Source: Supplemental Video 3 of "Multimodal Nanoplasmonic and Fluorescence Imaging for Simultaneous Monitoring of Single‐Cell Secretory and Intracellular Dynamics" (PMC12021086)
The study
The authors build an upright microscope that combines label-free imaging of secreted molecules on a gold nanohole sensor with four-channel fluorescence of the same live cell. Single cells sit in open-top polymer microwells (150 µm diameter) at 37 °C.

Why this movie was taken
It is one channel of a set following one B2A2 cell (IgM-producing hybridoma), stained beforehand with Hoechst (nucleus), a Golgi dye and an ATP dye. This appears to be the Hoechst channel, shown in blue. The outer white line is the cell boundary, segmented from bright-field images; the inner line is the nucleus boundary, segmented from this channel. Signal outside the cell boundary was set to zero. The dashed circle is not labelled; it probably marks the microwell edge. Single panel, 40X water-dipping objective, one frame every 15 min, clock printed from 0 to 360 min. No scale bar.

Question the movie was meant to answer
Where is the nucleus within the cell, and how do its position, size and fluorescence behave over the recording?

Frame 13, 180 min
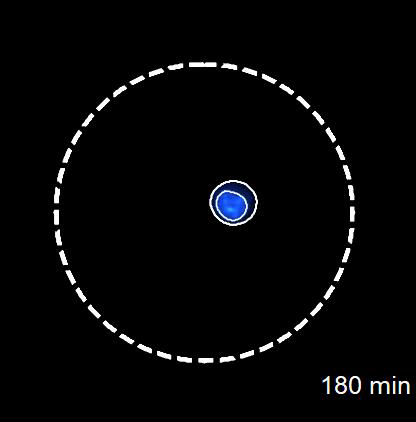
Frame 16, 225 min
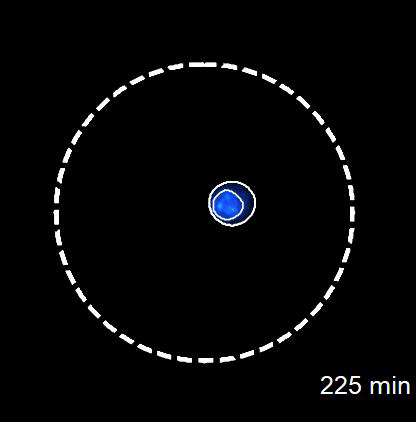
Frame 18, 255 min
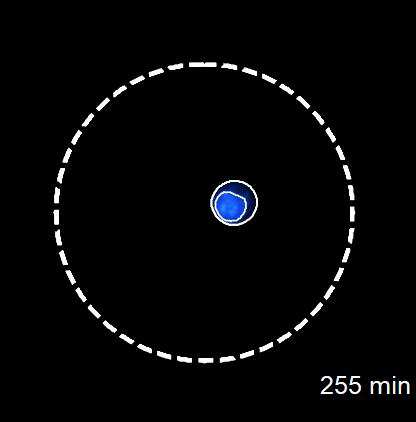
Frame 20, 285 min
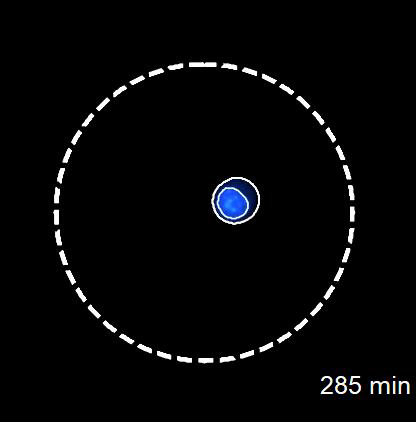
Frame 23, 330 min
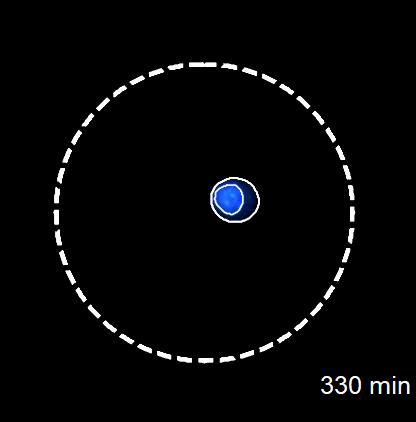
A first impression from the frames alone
A tapered nuclear lobe forms within 15 min and withdraws within about 30 min. Seen: a blunt corner at 225 min becomes a tapered lobe reaching into the cytoplasm at 240 min, beside a flat or slightly hollow face. It has mostly withdrawn by 255 min and the side is smoother by 270–285 min. The lobe is dimmer than the nuclear body but brighter than the cytoplasm. Established: soft nuclei deform under microtubule or actin force, and lymphoid cells commonly have little lamin A/C. Inference: this could be a local pull on the envelope, chromatin extruded beside an indenting centrosome–Golgi cluster, or a thin part of a lobed nucleus turned into view. In a round cell under no obvious external confinement, a brief pull strong enough to deform the nucleus would be worth knowing about.

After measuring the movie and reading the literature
Pointed nuclear outline overstates a dim shoulder
In one antibody-producing cell the drawn nuclear outline grows a pointed corner in 1 of 25 frames, but only a dim smear of DNA stain lies under the tip, so the outline overstates the shape, a full-brightness nuclear lobe is ruled out, and no pull on the nucleus is shown.

What cannot be tested comes first: this is one event in one cell, caught in one of 25 frames, with no depth images, no nuclear-envelope marker and no second Hoechst movie opened. The cause of the change is therefore untested.

The movie follows the nucleus of a round antibody-secreting hybridoma cell every 15 minutes. At 240 minutes the software-drawn nuclear outline grows a pointed corner toward the cytoplasm. Its area rises from 657 to 735 pixels and falls to 685, and its corner, 3.2 pixels above the median radius, exceeds all 24 other frames (at most 2.2).

The DNA stain is less dramatic. At half level its corner is 1.5 pixels, within the 0.7-2.3 of other frames, and the outline overshoots it by 4.5 pixels, the most in the movie. Under the tip is a smoothly fading shoulder, about a third as bright above cytoplasm as the nucleus, against a fifth before and after. I planted an artificial lobe of the same shape in five neighbouring frames. At full or 70% nuclear brightness it was obvious in 5 of 5; the real frame falls short. At 35% it was missed in 5 of 5. So a bright nuclear lobe is excluded, but a thin one is not.

Some evidence runs against an outline-only account. In the lobe's sector the half-level stain contour moves from -0.4 to 1.5 and back to 1.0 pixels, and ATP signal there dips from 1.20 to 0.93 while Golgi signal does not change. Some local change in the stain is real, although frames 4, 7 and 10 show comparable corners there.

Timing hints at altered imaging or orientation. The paper's Figure 2e shows all three dye curves stepping up at four hours, and bright-field sharpness has its largest one-frame fall. But the Golgi movie itself does not step up (-6%), and sharpness stays low after the tip withdraws. I therefore treat a focus shift as possible, not shown. The flat nuclear face also drifts around the nucleus, compatible with rotation.

I put an exaggerated outline over a dim shoulder at about 60%, a turning nucleus at 25% and a real thin extension at about 12%. A mechanical pull is not supported by anything measured.

The paper plots the size blip but does not discuss shape in the passages read. Transient microtubule-driven nuclear deformation is known in yeast, and dim-DNA blebs in other cells. A micrometre-scale version in a hybridoma would be a modest new case, if an envelope marker in 3D confirmed it.

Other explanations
1) Rotation of an angular or slightly lobed nucleus bringing a thin edge into view: about 25%. For: the flat face shifts around the nucleus (about 70 deg at 60-75 min, 130 at 135 min, 75 at 240 min, 15 at 315 min) and chromatin spots rearrange. Against: untestable in 2D; the hollow angle is unstable in rounder frames.
2) Real transient thin, DNA-poor nuclear extension (pull or chromatin extrusion): about 12%. For: excess Hoechst in the right sector and an ATP dip; a 0.35-brightness extension would be missed by the half-level test. Against: no sharp edge, no Golgi exclusion, one time point. No force marker exists, so a 'pull' is wholly untested.
3) Dye bleed-through from Golgi or ATP: about 2%. Golgi fell 6% at that frame; ATP rose 7% in the whole cell but fell in the lobe relative to cytoplasm.
4) Codec noise alone: about 1%; the shoulder covers about 20 pixels.

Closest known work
Nearest opened: PMC4490570, fission-yeast nuclei with transient microtubule-driven envelope fluctuations in 3D every 2.5 s. Same: brief local deformation. Differs: yeast, 50-60 nm average size, envelope marker and drug tests.
PMC11883270 (opened): nuclear blebs have reduced DNA density (0.68 of body in one measure). Same: dim Hoechst protrusion. Differs: discrete blebs with lamin imaging in adherent cells.
PMC516025 (opened): HL-60 cells poor in lamins A/C and B1 become lobed, blocked by nocodazole. Differs: fixed cells, days.
PMC3532443 (opened): actin-dependent nuclear elongation in T-cell activation. Differs: whole-nucleus elongation.
Abstract only: PMC10338514 (transient inward nuclear fluctuations before mitosis), PMC13751303 (microtubule-driven transient nuclear shape fluctuations).
Left as new: only a possible micrometre-scale dim extension in a round hybridoma cell, unproven; one search for hybridoma or plasma-cell nuclear shape found no match.

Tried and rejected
Solidity (z = -1.1) and eccentricity did not single out frame 17. Golgi as cause of the hollow: it lies roughly on the Golgi side in many frames, but the nucleus is off-centre away from the Golgi, so this is not independent. ATP sector control was too variable (0.46-1.17 just inside the outline) to decide. My earlier statement that other channels step at this frame was narrowed: true of Fig 2e, but in the movies only Hoechst and ATP rise, Golgi does not. The half-level contour as proof of no lobe was narrowed to 'no bright lobe' after the planted control. Scale: the dashed circle spans about 300 px, giving 0.5 um/px if 150 um; 0.425 fits the published areas better.

